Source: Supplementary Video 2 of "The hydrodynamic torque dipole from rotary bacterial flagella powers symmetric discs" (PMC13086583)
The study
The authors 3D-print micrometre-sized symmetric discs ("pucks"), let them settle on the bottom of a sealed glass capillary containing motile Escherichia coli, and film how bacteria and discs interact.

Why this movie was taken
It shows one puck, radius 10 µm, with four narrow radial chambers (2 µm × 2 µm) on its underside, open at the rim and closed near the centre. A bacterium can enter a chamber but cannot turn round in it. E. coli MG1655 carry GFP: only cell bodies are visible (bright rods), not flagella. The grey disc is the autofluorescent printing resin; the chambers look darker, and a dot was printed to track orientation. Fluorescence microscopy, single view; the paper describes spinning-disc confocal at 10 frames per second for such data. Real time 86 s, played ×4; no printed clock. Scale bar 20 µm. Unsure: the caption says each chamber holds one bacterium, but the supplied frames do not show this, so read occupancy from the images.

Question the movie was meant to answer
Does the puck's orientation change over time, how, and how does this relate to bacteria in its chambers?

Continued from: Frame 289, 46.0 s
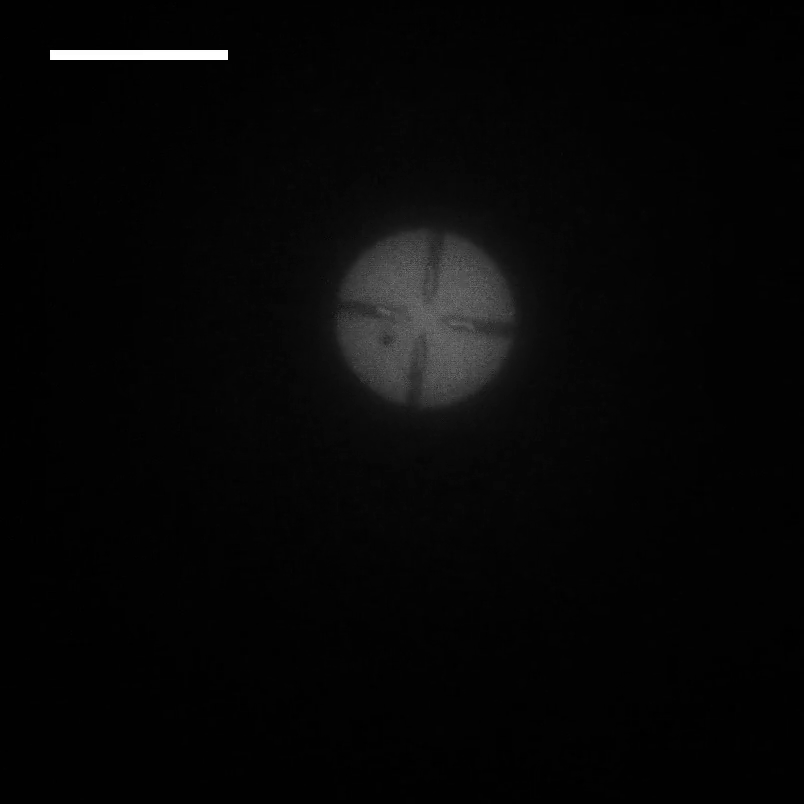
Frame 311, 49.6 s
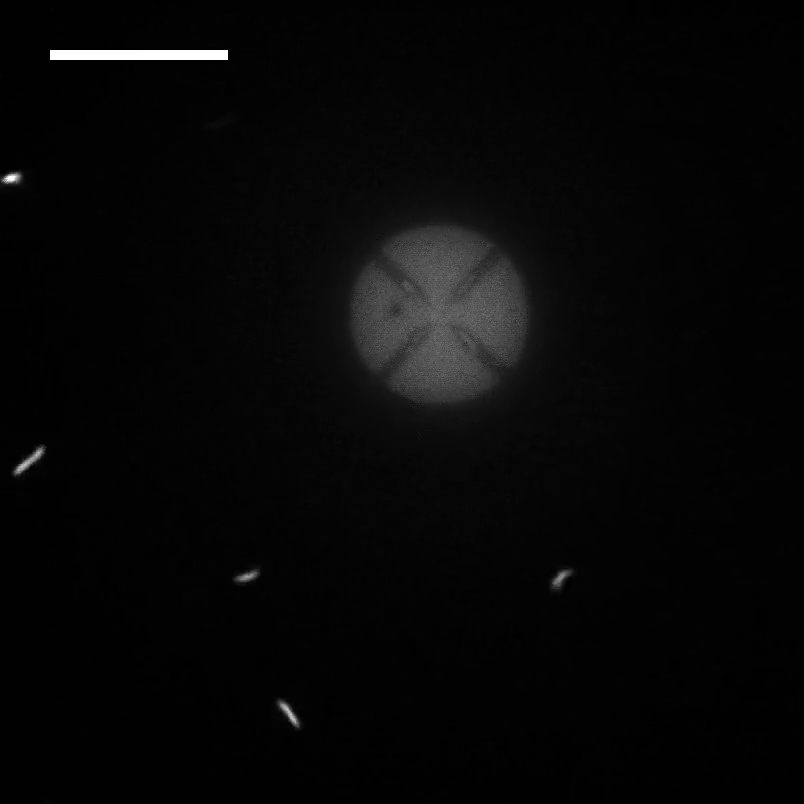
The residents remain the best explanation for the torque, because this interval gives a stricter control than the last: every clearly visible free cell stays roughly 20 µm or more from the rim, yet the puck turns another 35° or so clockwise in 3.6 s. That is about 10° per second, for roughly 495° in total. The turning is only slightly slower at first (about 9° per second) than after 47.8 s (about 10). Small changes of rate therefore need no visible collisions. Fluctuating motor output or a changing gap beneath the disc could be responsible.

Both bright residents keep nearly the same distance from the centre, while the puck drifts just under 2 µm, again without visible contact and again with the dot trailing.

Outside, one cell covers about 60 µm in 2.9 s along a gently curved path, about 20 µm per second without an evident tumble. This population therefore still contains vigorous swimmers, although the residents' own motor activity remains inferred.

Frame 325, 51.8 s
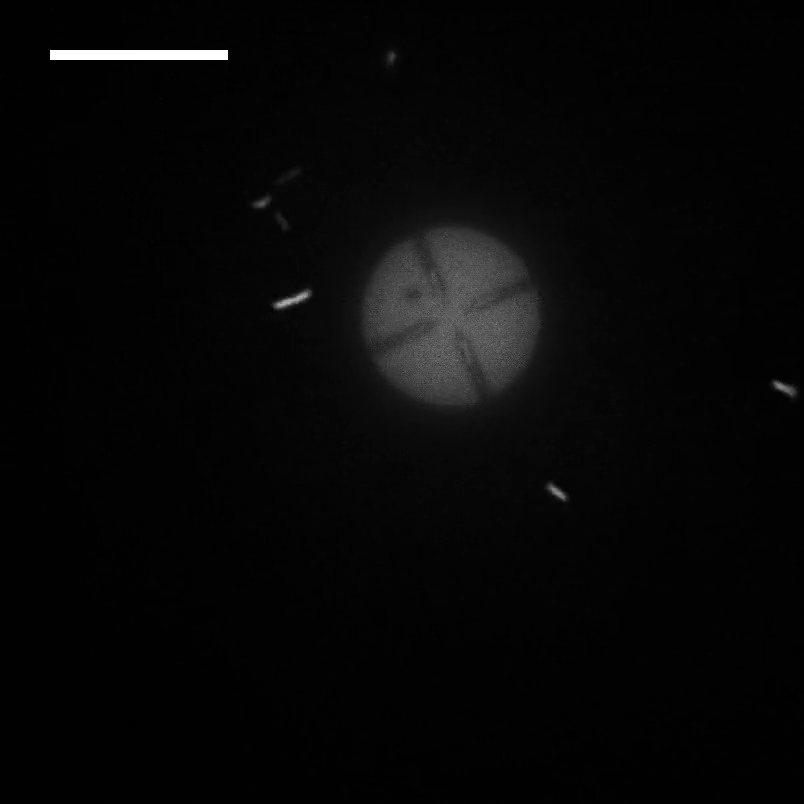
The residents probably keep driving the spin, now toward the upper end of its earlier range: the dot and chambers turn another 24° or so clockwise in 2.2 s (about 11° per second), for roughly 520° in total. Both bright cells stay near the closed ends. The puck shifts a little over 1 µm, about 0.6 µm per second and its fastest drift yet, still with the dot trailing. All visible free cells stay about 9 µm or more from the rim until 51.5 s, so neither the turning nor the drift needs visible collisions.

A free swimmer now shows a sign of the proposed mechanism. It covers about 35 µm at roughly 16 µm per second along a nearly straight path, while its body axis swings some 10 to 15° to either side. Such wobble is expected when the body counter-rotates against an off-axis flagellar bundle, although this sampling is too slow to follow each turn. The residents should have the same machinery, but their own counter-rotation remains unseen. By 51.8 s the swimmer is about 6 µm from the rim and heading toward it, so contact may follow.

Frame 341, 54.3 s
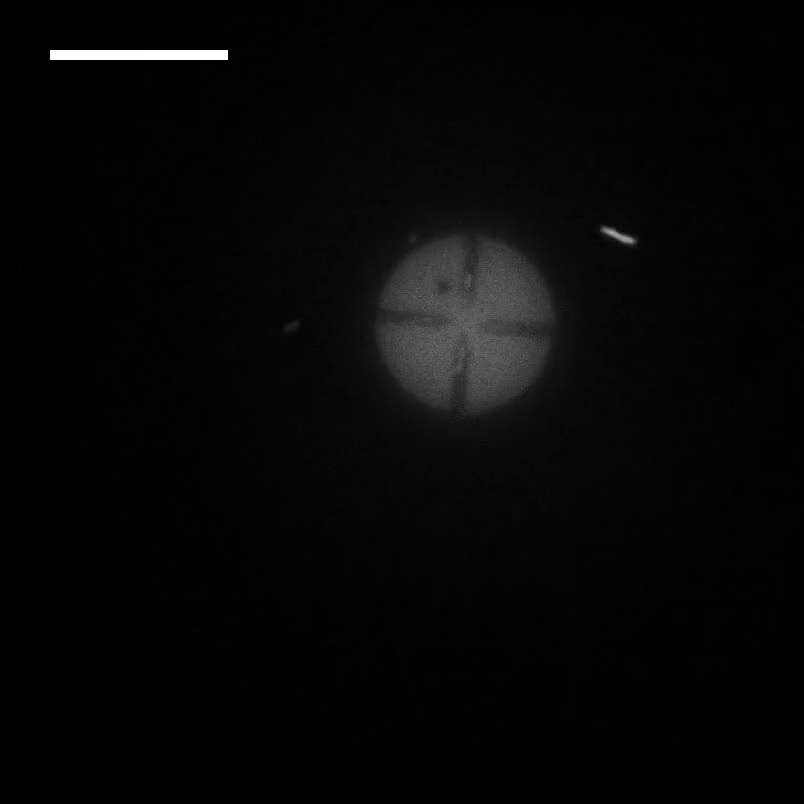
The residents probably keep the torque going while the approaching swimmer is deflected along the puck rather than captured. The dot and chambers turn another 26° or so clockwise in 2.5 s (about 10° per second), reaching roughly 540°, or one and a half turns.

The swimmer changes heading about 4 µm from the rim, skirts it with its body axis 1 to 2 µm outside in the spin direction, passes the dot-side resident's mouth at 53.1 s and leaves. It keeps roughly 15 µm per second and travels nearly parallel to the rim, so it is badly aligned for a 2 µm opening. Because it turns before any visible body contact, flow between cell and disc may have steered it, but a spontaneous reorientation is possible.

The spin shows no clear jump as it passes, so any push is small beside the steady drive. The puck drifts nearly 2 µm, away from the side where the swimmer approached, but fairly evenly and from before its closest pass. Both residents stay near the closed ends.

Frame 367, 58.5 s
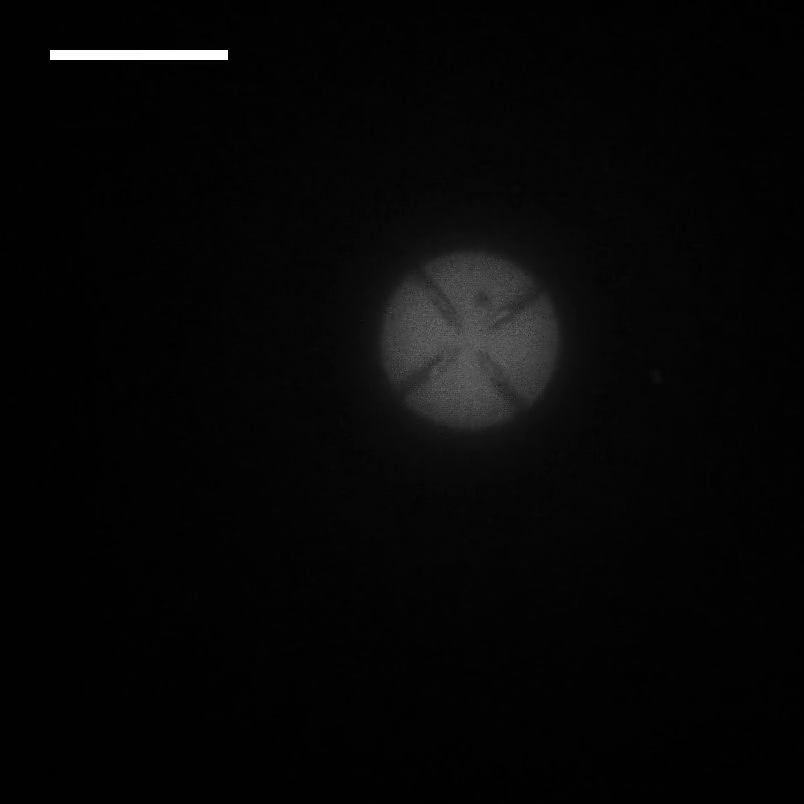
The residents probably keep driving the spin through the most vigorous pass of a free swimmer so far. The dot and chambers turn another 48° or so clockwise in 4.2 s (about 11° per second), for roughly 595° in total.

The fast cell covers about 30 µm per second, meets the rim in projection at 55.6 to 55.9 s between two chamber mouths, then leaves on a path bent away from the puck. Body contact or flow near the rim probably redirected it. It passes in the spin direction and could add a small push, but the puck shows no clear jump and keeps its rate after 57.1 s, when only faint, distant cells remain. At this scale a push should not outlast contact, so the continuing torque needs a source that stays with the puck.

Both labelled residents remain dimly visible near the closed ends, and from about 58 s the one away from the dot begins to tilt in its chamber. The puck drifts nearly 2 µm fairly steadily, toward the side the swimmer touched, so a shove from it is not the cause. The drift still leaves the dot trailing as the puck turns, which points to unequal thrusts from residents and away from flow or thermal motion.

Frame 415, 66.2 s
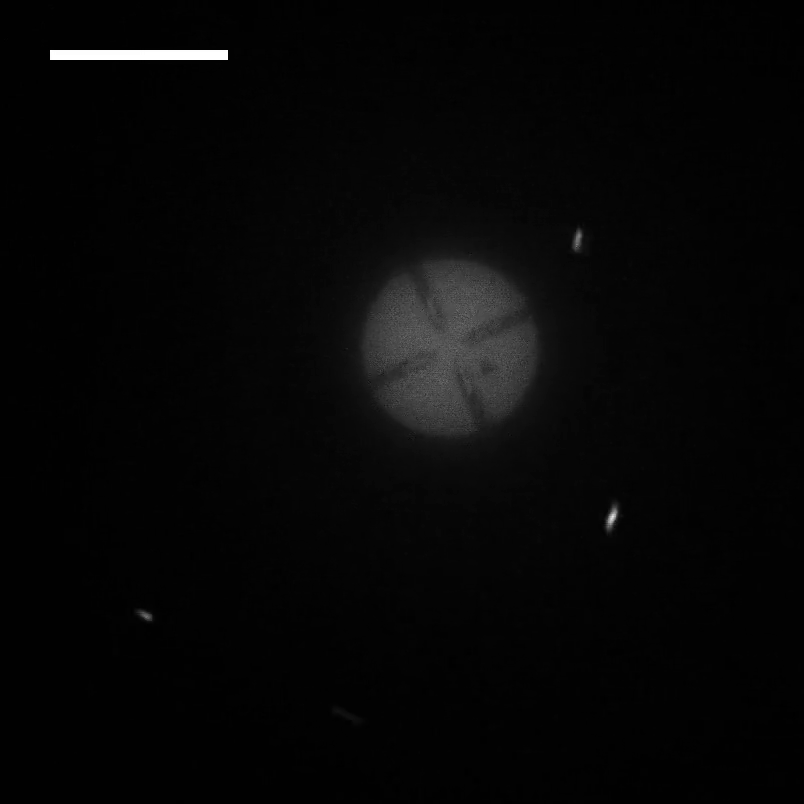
The residents probably still drive the spin, now at its fastest average so far. The dot and chambers turn another 103° or so clockwise in 7.7 s (about 13° per second), for roughly 700° in total, nearly two full turns. Random thermal turning grows only with the square root of time and should reach about 10 to 20° by now, so this accumulation points to sustained motor output.

The torque varies only gently: the rate is highest at about 14° per second until 61 to 62 s, then settles near 12 to 13° without a pause. No free cell comes closer than about 4 µm to the rim, and that passage at 65.4 s is after the fastest turning, so collisions do not explain the fast phase. It follows a change in how the resident away from the dot lies in its chamber, which has tilted against the chamber axis since about 58 to 60 s; whether this raises the torque is a guess, and a wider gap below the disc would also do it.

Both dim labelled residents stay in the inner parts of their chambers, and the puck drifts about 2.5 µm without visible contact, with the dot still trailing.

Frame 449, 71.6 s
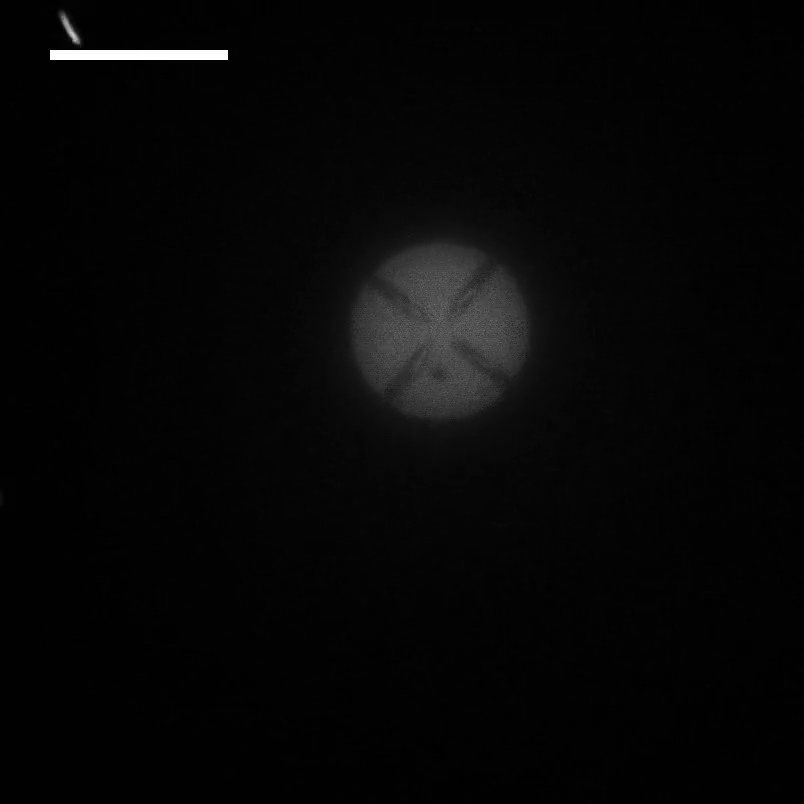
The residents probably still power the spin, with no sign that their motors are running down. The puck turns another 61° or so clockwise in 5.4 s, about 11° per second, so it has now passed two full turns (roughly 760°). That is slower than the last interval but no slower than at the start, so the cells probably keep enough proton motive force to run their flagella. The rate varies only between about 10 and 12° per second. Every visible free cell stays more than 15 µm from the rim from 67.1 s, so the turning needs no visible contact.

The labelled residents are now only faint bodies in the inner parts of their chambers, and the dot-side one is hard to make out by 71.6 s. Their GFP contrast has declined steadily since the start, while free cells arriving from elsewhere remain bright, so bleaching of the continually illuminated residents is the likely cause and does not mean lost motor activity. They now look much like the dim bodies in the other two chambers, which supports the idea that those are bleached occupants too. The puck drifts a little over 2 µm, again without visible collisions and with the dot trailing until the very end of the interval.

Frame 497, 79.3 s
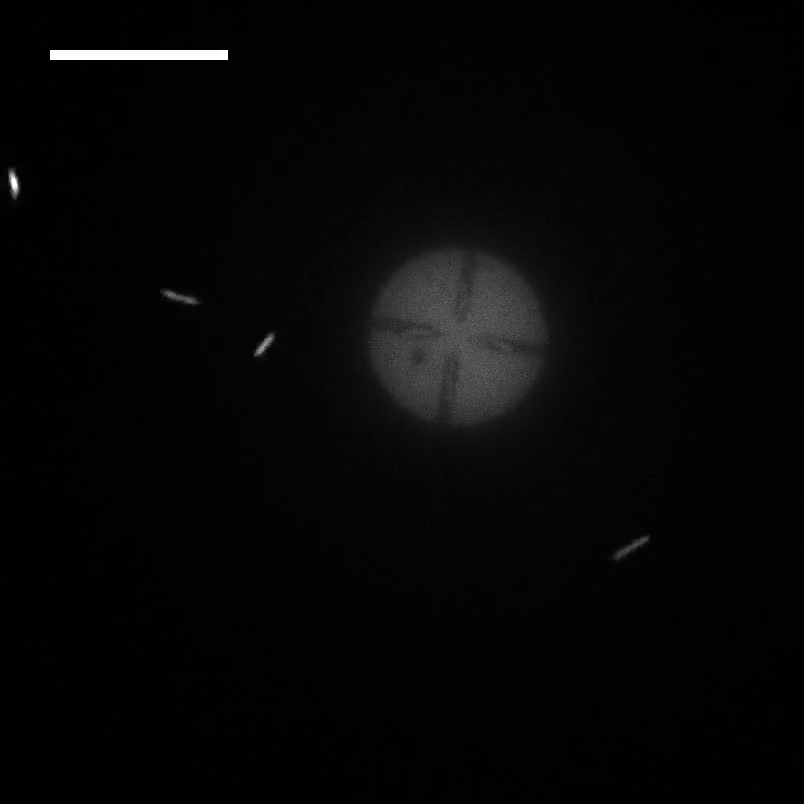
The residents probably still turn the puck, but torque falls or drag rises for several seconds. The disc turns another 62° or so clockwise in 7.7 s, reaching roughly 820°, or a little over two and a quarter turns. Its rate drops from about 10° per second at 72 to 73 s through 8° to about 7° after 75.4 s, the slowest sustained phase so far. This qualifies my earlier reading that the motors showed no decline.

A resident shifts in its chamber as the slowing sets in. The dot-side cell, which had lain still against the closed end since the start, changes position between about 72 and 74 s: its outer end leans toward the wall on the dot's side and a darker space opens round its inner end. Over 72 to 76 s the drift also changes direction relative to the puck by roughly 100°, and no longer leaves the dot trailing. A single tumble of about 0.1 s would be too short for this; a change in how this cell presses, weaker motor output, or a tighter gap beneath the disc could explain the slower turning. The first fits the timing best, but the link is only by coincidence in time.

Visible free cells stay about 7 µm or more from the rim, so collisions are an unlikely brake. One passes at about 12 µm per second, arguing against general loss of motility. Both labelled residents are faintly discernible in the inner parts of their chambers, so neither has left. The puck drifts about 2 µm without visible contact.

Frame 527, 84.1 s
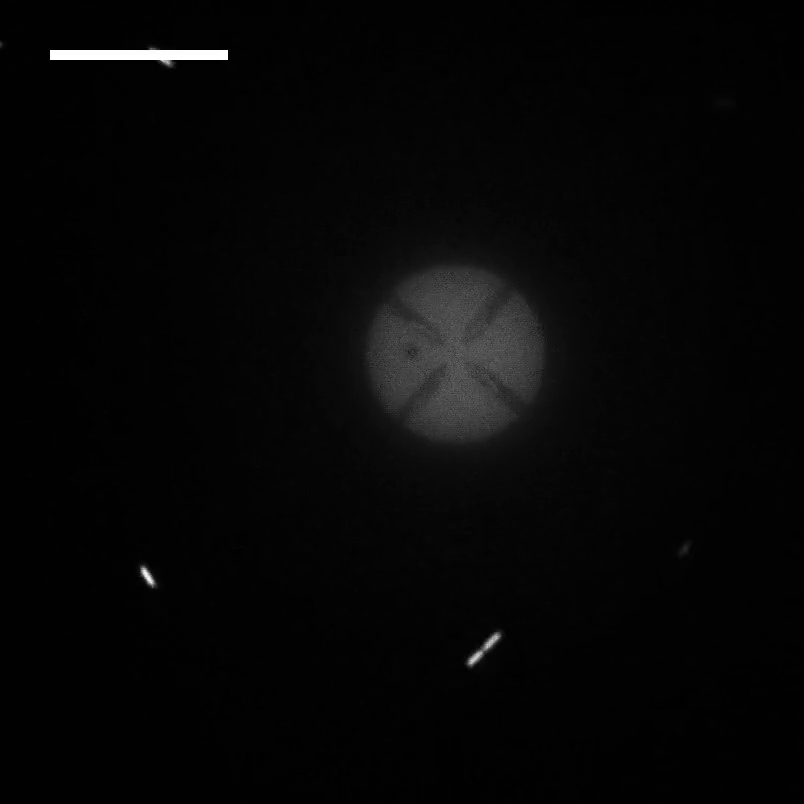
The residents probably keep driving the spin, but the weaker phase persists: the puck turns another 30° or so clockwise in 4.8 s (about 6° per second), for roughly 850° in total. It never visibly stops or reverses. The dot-side resident keeps its tilted position, and all the residents are only faintly discernible in the inner parts of their chambers, so a changed way of pressing, reduced motor output and higher drag in the gap cannot be separated.

One free swimmer noses against the rim from about 80.6 to 81.4 s between two mouths, then leaves at about 12 µm per second without entering. Another skirts the opposite rim at roughly 30 µm per second, against the spin. The slowing predates both, and the nearly 2 µm drift begins before the visible contact.

A free cell about 5 µm long shows a narrow GFP dip at its middle, probably a late division septum. Its two halves still swim together at 13 to 15 µm per second, so flagellar motors can stay active in this population even near division.

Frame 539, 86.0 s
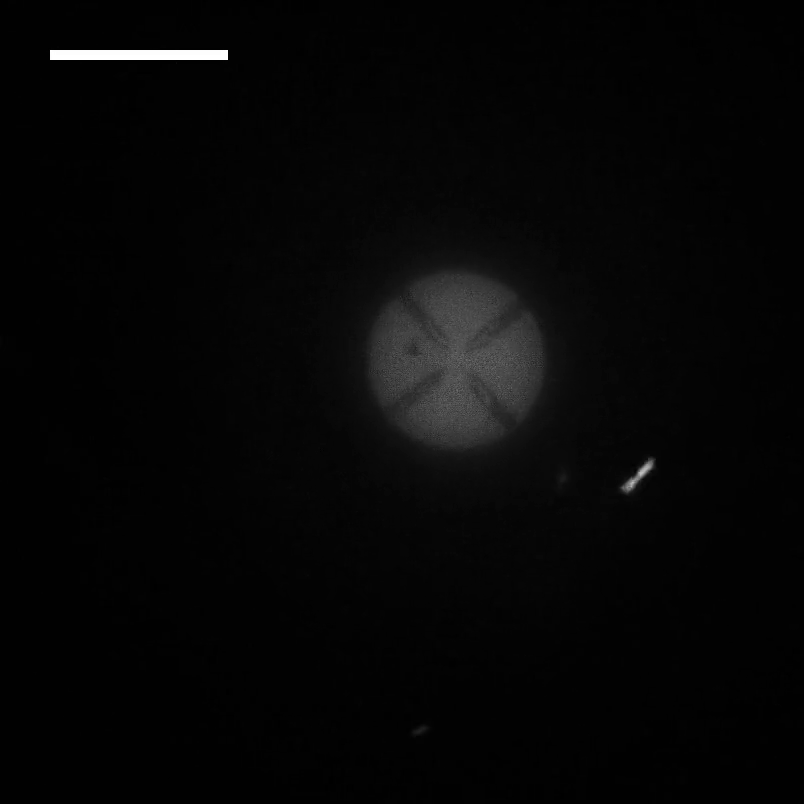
The residents probably keep turning the puck to the end, but still in the weaker phase. It rotates another 11° or so clockwise in 1.9 s (about 6° per second), with every visible free cell roughly 7 µm or more from the rim. Faint bodies remain discernible in the chambers, so lower motor output, changed pressing and higher drag in the gap cannot be told apart.

The cell with the probable septum swims about 13 to 14 µm per second while its body swings some 15° either side of its path. Its halves tilt together, so they are still joined.

Overall the puck makes about 2.4 turns (roughly 860°, averaging 10° per second) without a seen reversal, while its centre drifts along loops that turned with the puck for long periods. Both the torque and the small net push therefore came from something fixed to it. A mirror-symmetric disc does not choose a direction itself, so the handed counter-rotation of body and flagella is a good candidate. Off-centre wall pressing remains possible from this puck alone, and its flagella are unseen. In companion recordings from this study a puck without channels turns about twenty times more slowly, and six four-chamber pucks all turn clockwise, which favours a handed mechanism over chance placement of cells.

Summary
*E. coli* flagellar motors convert proton motive force into rotation of the flagellar bundle, and the cell body counter-rotates. Here two brightly GFP-labelled cells occupied opposite chambers of the puck at 0 s, with their inner ends near the closed ends, and dimmer rod-like bodies, probably bleached cells, lay in the other two. Their narrow chambers prevent turning round, so they probably kept pressing inward. The puck turned clockwise in this view without a seen reversal: half a turn by about 18 s, one turn by 37 s, two by about 68 s and roughly 2.4 by 86 s, averaging 10° per second. It was fastest at 58.5 to 66.2 s (about 13° per second) and slowest after 75.4 s (6 to 7° per second). Its centre stayed within about 5.5 µm of its start, consistent with largely cancelling thrusts. Its drift (0.2 to 0.6 µm per second) turned with the puck for long periods, so the leftover push also came from the puck's own residents. The residents remained in place, apart from brief slips, while their GFP bleached. Free swimmers came and went, and the spin persisted without visible contacts, as at 45.4 to 49.6 s.

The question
Yes: the orientation changes persistently and in one direction, which the dot shows clearly at 0, 32.0, 46.0, 58.5 and 86.0 s. Far exceeding expected thermal turning, this points to a continuous drive that travels with the puck. The residents are the best candidates, especially as spinning continues without nearby swimmers (46.0 s) and the drift co-rotates. Opposite body and flagellar rotation, pushing sideways at different radii, would give every cell the same torque sign. Companion recordings support this: a puck without channels turns only about 0.5° per second, six four-chamber pucks all turn clockwise, and a single cell crossing a channel turns its puck about 3° clockwise and then partly back as it leaves. Off-centre wall pressing is therefore less likely, though not excluded for this puck. The flagella are unseen, and occupancy does not clearly change. Two occupants are certain, a third is clear as a dim body and a fourth is weaker, which agrees with the caption's four.

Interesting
1. A resident can lose its seat and recover it. The cell away from the dot slides out 2 to 2.5 µm at 26.5 to 28.6 s and again at 40 to 42.7 s, then returns in about 1 to 1.5 s, still facing inward. The rate falls with the first slip but not clearly with the second. The slips are certain; a lapse in thrust is a guess. Labelled flagella and a smooth-swimming *cheY* mutant would test it.

2. The balance of forces changes when cells shift. After the first slip the drift stops and resumes in a new direction relative to the puck, with the dot trailing. When the dot-side resident tilts at 72 to 74 s, the drift swings again and the spin slows to 6 to 7° per second. The timing is clear, the cause is not. Gap imaging with tracking of each cell's angle could separate cell posture from drag.

3. No bacterium is clearly seen to enter a chamber in 86 s, despite several encounters; a visitor dips about 1 µm into an occupied mouth and leaves at 32.0 to 32.9 s. If all four chambers are already occupied, this is expected, with residents' bodies and flagella in the way. Rim-following swimmers are also poorly aligned. Compare entry into empty and occupied chambers, including non-motile occupants.

